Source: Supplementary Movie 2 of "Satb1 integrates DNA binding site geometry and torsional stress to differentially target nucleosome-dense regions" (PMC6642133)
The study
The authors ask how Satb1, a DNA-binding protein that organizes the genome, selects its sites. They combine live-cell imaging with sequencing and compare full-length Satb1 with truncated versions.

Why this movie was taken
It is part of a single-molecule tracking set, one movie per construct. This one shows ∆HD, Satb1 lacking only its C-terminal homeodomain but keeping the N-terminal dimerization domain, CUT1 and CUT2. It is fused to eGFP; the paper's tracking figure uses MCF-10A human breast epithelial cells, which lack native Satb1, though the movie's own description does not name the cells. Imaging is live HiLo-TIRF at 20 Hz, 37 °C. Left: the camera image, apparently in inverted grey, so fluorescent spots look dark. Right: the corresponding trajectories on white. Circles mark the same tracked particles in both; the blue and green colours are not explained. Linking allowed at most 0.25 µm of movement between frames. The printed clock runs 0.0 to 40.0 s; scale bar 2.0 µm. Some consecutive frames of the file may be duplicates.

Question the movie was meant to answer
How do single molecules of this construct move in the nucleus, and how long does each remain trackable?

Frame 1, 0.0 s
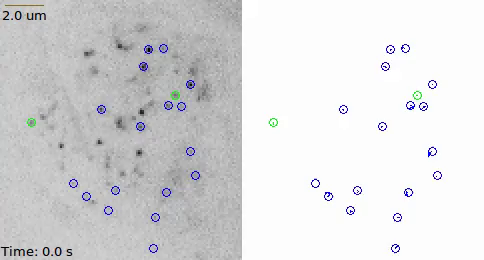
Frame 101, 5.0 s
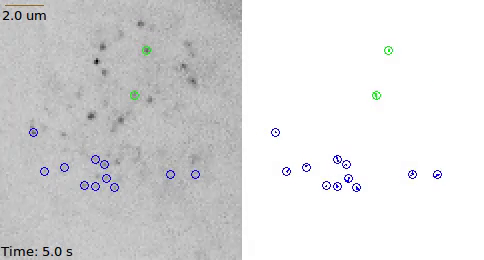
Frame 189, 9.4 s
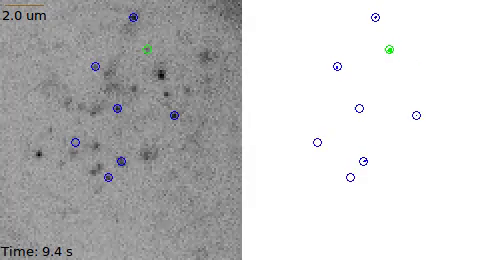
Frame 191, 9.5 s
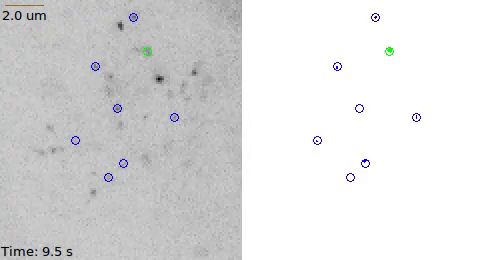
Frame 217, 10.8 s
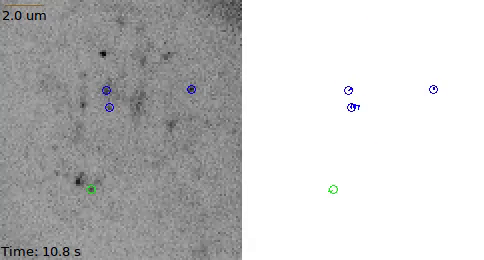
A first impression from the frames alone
A molecule that shifts about 0.4 µm stops at a place that had already been used repeatedly. Note 2 describes a lower-right track that shifts about 0.4 µm between 7.8 and 8.0 s and then stops. The contact sheets show that its stopping point matches, to about 0.1 µm, a place already circled at 0.0, 2.2, 3.4, 4.6, 5.0 and 5.7 s. At 6.8 s the track sits about 0.35 µm to the side. A second place roughly 1 µm away is also circled both at 4.6-5.0 s and at 8.0 s. If linking is right, the molecule did not settle at random but moved onto a pre-existing preferred site, as expected for local search and recapture within a cluster of binding sites. The spots are faint and a neighbour is tracked close by, so a track jumping to a second, persistent emitter is a serious alternative.

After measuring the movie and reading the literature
An apparent molecule jump is a tracking error
In the one event examined, a DNA-binding protein that seemed to hop 0.4 micrometres onto a favourite site very probably did not move: the "destination" was already lit beside it in all 15 frames checked, so the software most likely joined two neighbouring spots into one track.

What could not be tested comes first: raw camera frames, every other movie frame and the authors' localisation table were unavailable, so the linking step itself could not be repeated. The verdict rests on one event in one cell.

The first reader saw a track of Satb1 lacking its homeodomain shift about 0.4 µm and stop where earlier tracks had been, and suggested recapture within a cluster of binding sites. The overlay does show this. Place A is circled early, a new green track sits at B in frames 129-157, and that track then steps onto A and stays to frame 173.

The camera image does not support a moving molecule. While the track sat at B, A was lit without a circle in 15 of 15 kept frames, at a level matched by 0.4% of random sites. The signal lies on A's side of the circle rather than all round it, and averages show two spots. The reader's refutation test, both places occupied at once, is met.

I then fitted both spots together on unmasked pixels. Just before B vanished, A read 4.66 and B 5.68. Just after, A read 4.23, then 3.53, and B was zero. Had B's molecule joined A, A should have risen to about 10. The likely account is that B ended and the nearest-neighbour linker, capped at 0.25 µm, took the neighbour. A simple model shows that one Gaussian fitted to two equal spots lands halfway, so two permitted steps could bridge the gap. The halfway circle at frame 159 fits, but that route, and whether B bleached, unbound or left focus, is inferred.

Some measurements pull the other way. A dimmed soon after the shift and wandered by about 0.2 µm, and its final disappearance differs between methods. The spots are dim; a looser null once exceeded A's level.

A's repeated use looks like one long-lived spot tracked in pieces, since it glowed without circles too; rapid replacement by new molecules cannot be excluded. The second place is also persistent.

More widely, shifts ended at previously circled places in 3 of 19 cases, against 3.0 expected, in four movies, and in 4 of 13 against 4.18 when a looser search included this event. I do not claim that other shifts are mislinks: only 7 of 16 measurable arrival points were clearly bright beforehand.

The paper reports hotspots and state-changing tracks, not this event. Misconnection between neighbours is a known error (PMC4095940). Nothing biologically new is left.

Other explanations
1. B's molecule hopped onto occupied A (about 3%). For: B ends as the track arrives; the paper describes hotspots. Against: A gained no signal. It would need A's own signal to vanish and B's to halve at that moment.
2. One molecule went A to B at f127-129 and back (about 1%). For: A's blue track ends at f127, last circle slightly toward B, and B's starts at f129. Against: A lit in 15 of 15 frames.
3. Drift or focus change (<1%). Against: B goes dark while A stays.
4. Halo of the drawn circle (<1%). Against: direction control, unmasked-pixel fit.
5. A is static background rather than Satb1: cannot tell; the verdict does not depend on it.

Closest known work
Nearest: PMC4095940 (opened in part). Same: compact search with returns to visited places as biology, and misconnection of neighbouring molecules as a density-dependent error, estimated there. Differs: c-Myc and P-TEFb, and misconnections judged to fall mainly at track ends.
PMC6642133 (opened in part): same movie and protein; reports site re-use and state-changing tracks, not this event.
PMC4381973 (opened in part): simulated faster rebinding of Sox2 within enhancer clusters; no tracked hop of this sort in the passages read.
PMC8286828 (opened in part): review of trapping and revisiting.
PMC10212543 (opened in part): lists tracking errors among confounders of residence time.
Left as new: nothing biological; only that this one displayed track is very probably two molecules.

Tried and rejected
- A to B and back by one molecule: A stayed lit, 15 of 15.
- Circle halo: rejected.
- Shifts in general end at earlier sites: 3 of 19 against 3.0; 4 of 13 against 4.18 in the main movie with looser settings.
- Mislinking as a common cause of such shifts: suggested in my first draft, withdrawn. Arrival points were brighter beforehand than mirror points (2.10 vs 0.24, n = 14, p = 0.002), but only 7 of 16 measurable ones exceeded 1.5, and other events were not inspected one by one.
- Inside-circle brightness covers few pixels and may include circle ink; replaced by the two-spot fit.
- First circle detector undercounted and was loosened; one survey script crashed and was rerun.

